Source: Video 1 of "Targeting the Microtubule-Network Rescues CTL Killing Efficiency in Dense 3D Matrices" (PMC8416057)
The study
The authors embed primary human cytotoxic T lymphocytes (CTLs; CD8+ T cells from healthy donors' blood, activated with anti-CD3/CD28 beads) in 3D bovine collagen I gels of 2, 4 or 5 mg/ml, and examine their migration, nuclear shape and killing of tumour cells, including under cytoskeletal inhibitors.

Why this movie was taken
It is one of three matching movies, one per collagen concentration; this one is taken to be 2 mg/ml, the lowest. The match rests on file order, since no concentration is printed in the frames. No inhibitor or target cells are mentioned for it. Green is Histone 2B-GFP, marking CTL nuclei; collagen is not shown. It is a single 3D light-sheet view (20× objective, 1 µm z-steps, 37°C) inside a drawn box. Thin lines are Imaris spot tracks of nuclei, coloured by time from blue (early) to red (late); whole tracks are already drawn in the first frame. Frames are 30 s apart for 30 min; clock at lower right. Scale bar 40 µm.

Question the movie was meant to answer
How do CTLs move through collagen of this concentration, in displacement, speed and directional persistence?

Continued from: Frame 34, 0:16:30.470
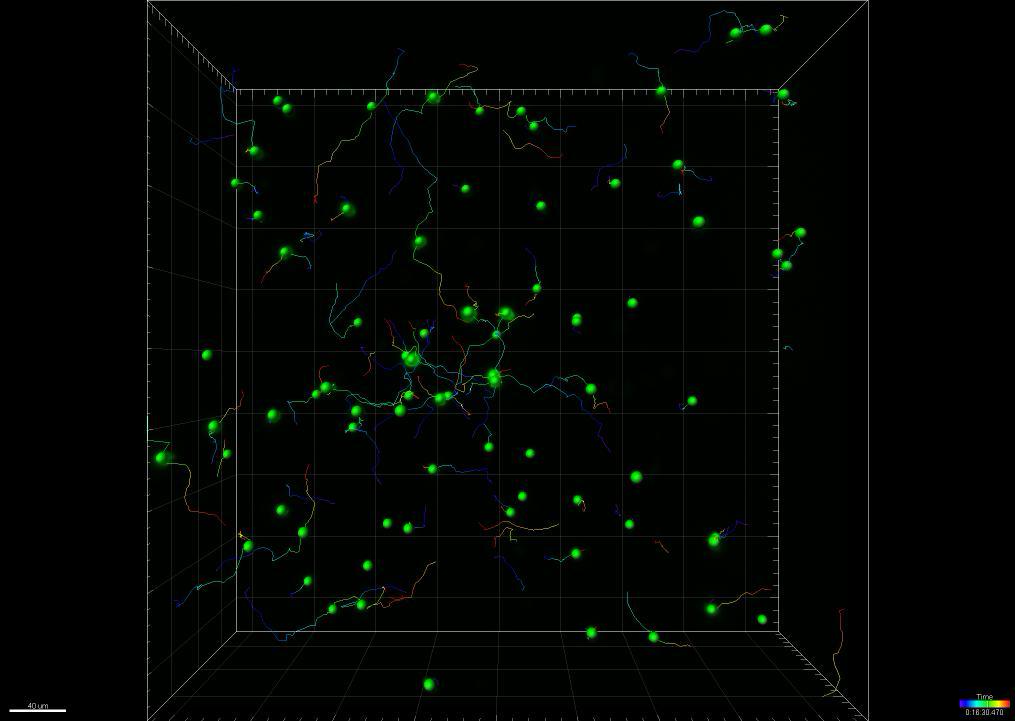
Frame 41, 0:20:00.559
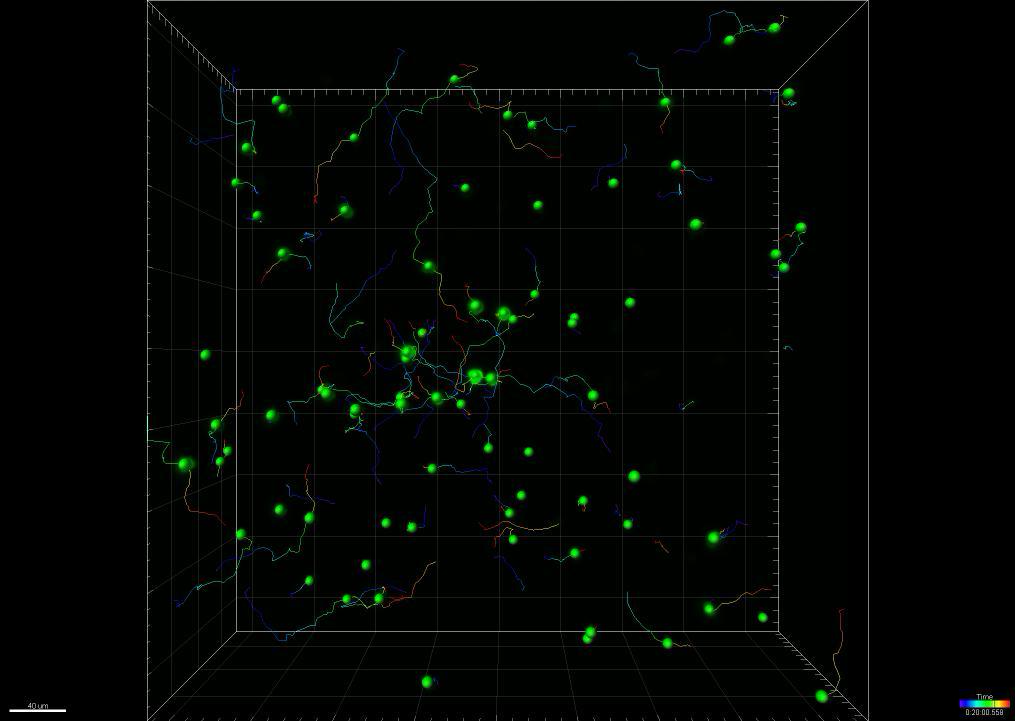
The CTLs keep alternating stalls with forward surges, and the overlapping pair right of centre resolves. The larger nucleus emerges on the far side, still heading inward, leaving the smaller about 11 µm behind, so they most simply passed, though brief contact remains possible.

At far left, one CTL stays put for about 90 s, then advances about 10 µm in a minute. Its fluorescence extends in the direction it will take and closes up as it surges, which could be the leading part of the nucleus entering a gap first. But the haze lay on that same side when the cell was heading elsewhere, so out-of-focus light seen obliquely could produce most of it. The CTL on the long central track takes 3.5 minutes over about 18 µm while curving smoothly.

At the lower edge, the pair that earlier failed to meet travels the same way along nearly one track, about 12–14 µm each and staying 20–23 µm apart, as if using a common low-resistance path; they are drawn at similar size, so their depths may be similar too. Another at upper left covers about 26 µm. Several nuclei appear or drop out, and many barely move.

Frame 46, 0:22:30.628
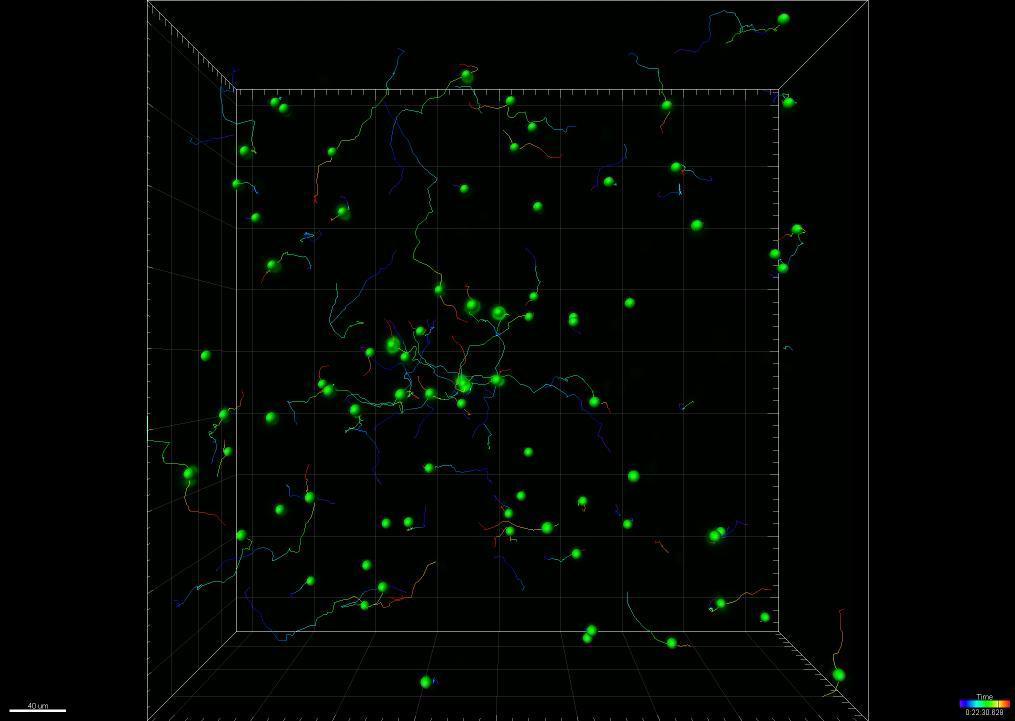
The CTLs keep separating along their own routes, and the recent pairs come apart. Right of centre, the large nucleus continues inward while its counterpart moves the opposite way, widening the gap from about 11 to 25 µm, so they did pass without lasting contact. At the lower edge, the leading cell turns off and then almost stops, while the follower keeps to the original line for about 14 µm. Their common path therefore forks, or the leader simply repolarised; an opened path does not bind the cell behind.

The CTL on the long central track speeds up again, covering about 18 µm fairly evenly, so its earlier slowing was not lost motility. At upper left, another makes about half of its 18 µm in one 30 s surge, probably one contraction cycle after a stall.

A central lobed profile resolves into two nuclei as the larger leaves, again overlap rather than constriction. Several nuclei appear or drop out, and many cells barely move.

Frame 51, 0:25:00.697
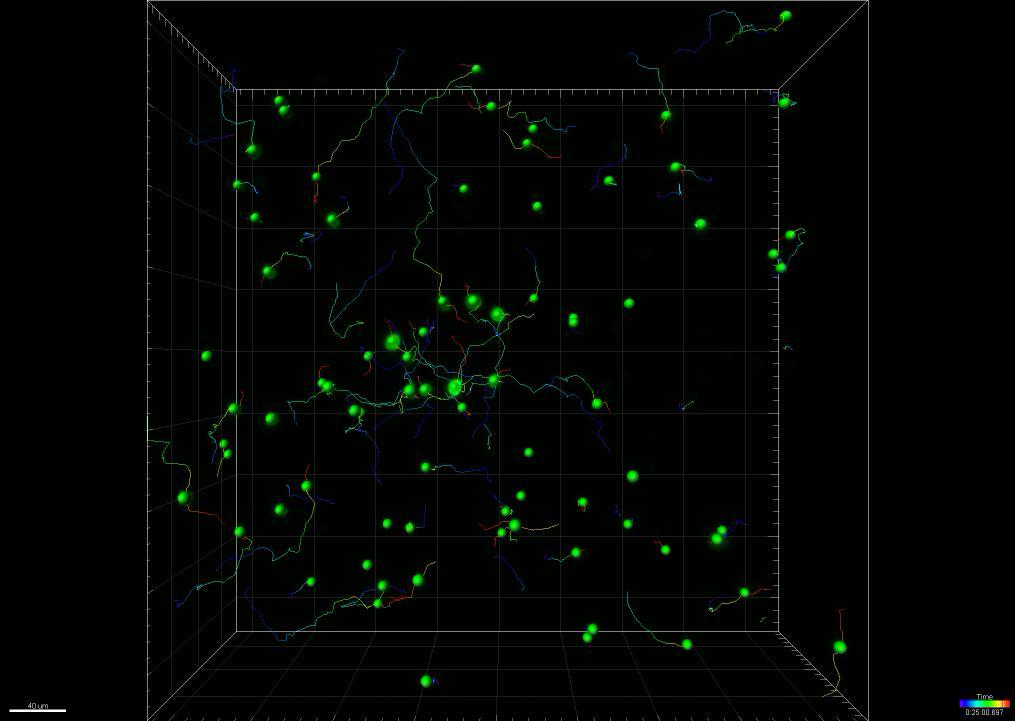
The CTLs still surge at different times, and direction often outlasts a slowdown. At upper left, one makes about two-thirds of its 21 µm in the last minute, while the mover at lower right corner does the reverse, covering most of its 20 µm in the first minute. The CTL on the long central track nearly stalls for 90 s, then resumes its heading, totalling only about 8 µm; its polarity probably persists while a pore or weak traction delays the nucleus.

At far left, one CTL advances about 18 µm, half of it in the first 30 s. Its fluorescence is displaced sideways, across the direction of travel, so this haze is not a sign of a nucleus drawn out along its path. Right of centre, another continues inward for about 23 µm.

At the lower edge, a nucleus appears at its track's start and travels about 18 µm toward the earlier leader and follower, perhaps using their low-resistance path in the opposite direction. The large central profile changes irregularly, so overlap cannot be excluded. Brief dropouts continue, and many CTLs barely move.

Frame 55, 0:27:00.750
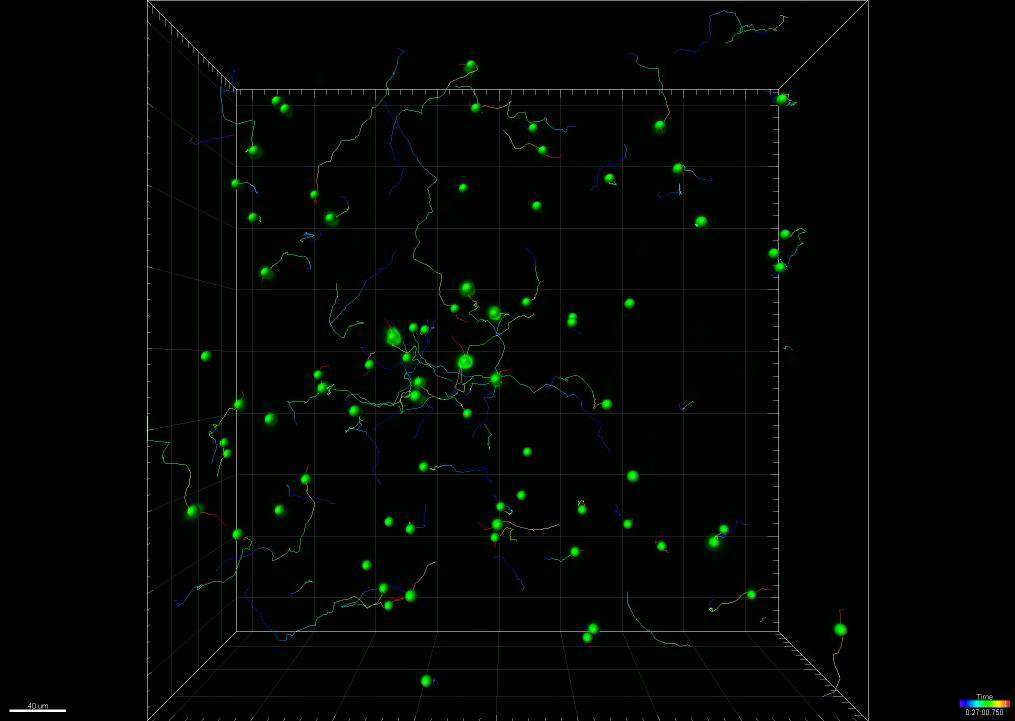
The CTLs still move by stalls and surges, and the large central nucleus gives a clearer example of probable squeezing. It creeps about 6 µm in the first minute while irregular, then covers about 14 µm in the second and ends compact and round. No second nucleus is left behind, so overlap is now less likely; contraction probably drove the nucleus through a gap and let it recoil, though blur remains possible. In fibrosarcoma cells crossing narrow pores, such deformation and rounding accompany speed peaks (PMC6627020).

At far left, one CTL advances about 11 µm and turns toward its next drawn path; the haze beside it lies on the same side as before, so it cannot be taken as a new squeeze. The CTL on the long central track resumes at about 11 µm, so its stall was temporary.

At the lower edge, the newcomer and the earlier follower close from roughly 33 to 17 µm, which fits a route open both ways, but they have not met. Two nuclei vanish at track ends and two left-hand neighbours drop out briefly, again exit or detection limits. Many others barely move.

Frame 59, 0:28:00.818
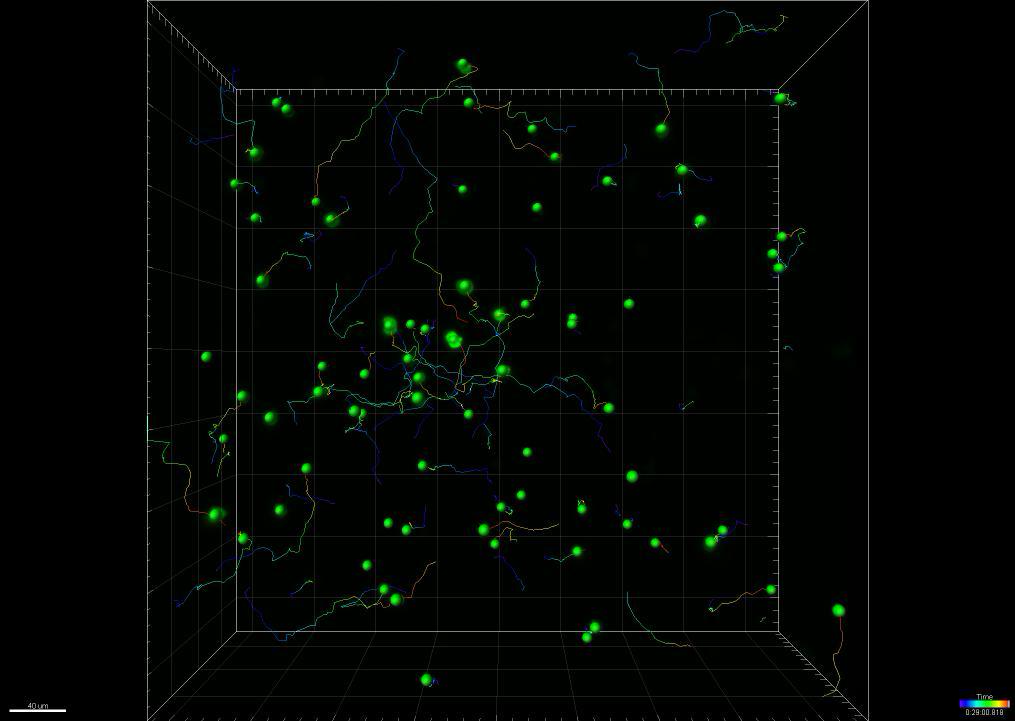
The CTLs continue to migrate intermittently, and the large central nucleus probably enters another constriction. It stays round over the first minute while advancing about 7 µm, then becomes lobed as it covers another 11–12 µm over the second. Shape changing with forward motion fits contraction forcing the nucleus through irregular pores, although a second nucleus emerging from a different depth could add a lobe.

At far left, one CTL advances about 16 µm in small, fairly even steps of 2–5 µm; its fluorescence still spreads to the same side as before, so it gives no separate sign of squeezing or recoil. At the lower edge, the newcomer and follower close from 17 to about 7 µm, then form one profile for the last two time points. The newcomer, drawn larger as a nearer cell would be, hides the smaller follower, so they probably lie at different depths; whether they will pass or turn back is not yet shown.

The CTL on the long central track creeps about 6 µm, then drops out before its track ends. A left-hand nucleus vanishes for two time points and returns, again a detection gap. Two lower-right cells each advance about 14 µm, while many others barely move.

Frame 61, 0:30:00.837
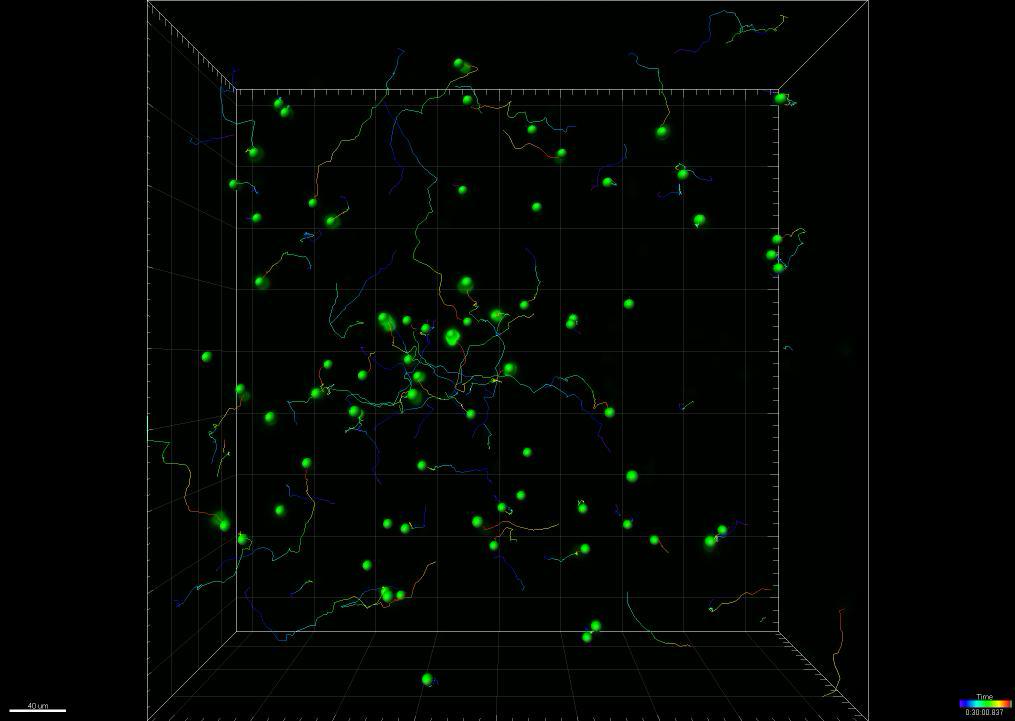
The CTLs remain mixed in motility to the end: in the last minute (29:00–30:00), the clearest movers advance about 5–11 µm, while many others barely shift. At the lower edge, the follower reappears beyond the newcomer, about 10 µm away. The larger-drawn newcomer keeps its heading and the smaller follower comes out on the far side, so they passed and did not turn back. The route here carries traffic both ways in projection, but the difference in drawn size suggests that they crossed at different depths and did not share one pore.

The large central nucleus nearly stops and draws in its lobes within 30 s, compatible with recoil. The far-left CTL advances about 10 µm with haze trailing. Nearly all movers show fluorescence about one step behind their tracking sphere in the final time point alone, so this trailing is a display lag and says nothing about nuclear shape.

The CTL on the long central track reappears at its track's end, making its loss a detection gap. Two lower-right nuclei vanish at track ends, again fitting exit or lost detection.

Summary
Activated human CTLs search the collagen by intermittent migration. From other work, an actin-driven front probably advances through pores while actomyosin contraction brings up the nucleus; only nuclei are seen here, each drawn as a tracking sphere over its H2B-GFP haze. From the first two minutes the population was mixed, and it stayed so: fast cells advanced about 8 µm/min, up to 13 over 90 s, while many shifted only a few micrometres. Movers stalled and surged, once by about 16 µm in 30 s (by 14:30), often keeping their heading (5:00–6:30, 25:00–27:00), but some turned sharply (8:30, 12:30) or reversed (12:30). Several passed one another in opposite directions (6:30, 12:30, 16:30–22:30, 29:00–30:00), and no stable clusters formed. Lobed fluorescence accompanied some advances (2:00–6:30, 27:00–29:00) and might reflect squeezing and recoil. But several lobed profiles proved to be overlapping cells, the far-left cell's haze kept to one side whatever its heading, and the trailing haze at 30:00 is a display lag, so deformation remains unproven. Losses and appearances mostly fit entry, exit or detection gaps.

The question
The movie answers partly. CTLs in this gel move heterogeneously. Of 46 cells followed almost throughout, 20 end within 10 µm of where they began and 10 end more than 40 µm away. Averaged over 10 min, the typical cell moves under 2 µm/min and the fastest tenth over 5. The CTL on the long central track nets about 170 µm between 0:30 and 30:00, nearly 6 µm/min including pauses, and the large nucleus starting right of centre ends roughly 140 µm away. Movers are fairly persistent: over 10 min their net displacement is typically about 0.7 of their path, although they bend and occasionally reverse. Measured the same way, about 25% of 10-min segments net over 20 µm here, about 30% in the 4 mg/ml companion movie and about 7% in the 5 mg/ml one. This suggests that displacement drops mainly in the densest gel. These are projected values from one perspective view per gel, with automatic linking; the 3D track data and replicates are needed. The legend for Movie 1 gives 2 mg/ml, though no frame prints it.

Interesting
1. Near-stationary cells sit beside fast ones throughout. In earlier work on CD4 T cells in collagen, only 20–50% migrated spontaneously, so a still subset is not unusual (PMC2276041). They could be trapped, less polarised, differently activated or dying. The pattern is clear; its cause is unknown. Viability and F-actin dyes, collagen imaging and longer tracking would separate these.

2. Cells follow one another (20:00) or pass in opposite directions along nearly common routes, until some diverge (22:30). Low-resistance paths or fibre guidance could explain this, and two-way traffic argues against one attractant drawing all cells. I am unsure: the followers are drawn at similar size, but two of the passing pairs (12:30, 30:00) differ in drawn size and probably crossed at different depths. Imaging collagen with the cells and comparing 3D tracks with randomised ones would test it.

3. Stalls often end in surges along the old heading, suggesting that polarity outlasts blocked nuclear movement. The rhythm is fairly convincing; nuclear gating is a guess. In fibrosarcoma cells, speed peaks when a deformed nucleus recoils after a pore, and lamin A/C loss dampens this (PMC6627020). Co-imaging actin, myosin, nucleus and pores, then inhibiting contractility or altering lamin A/C, would show whether surges in CTLs follow nuclear passage.

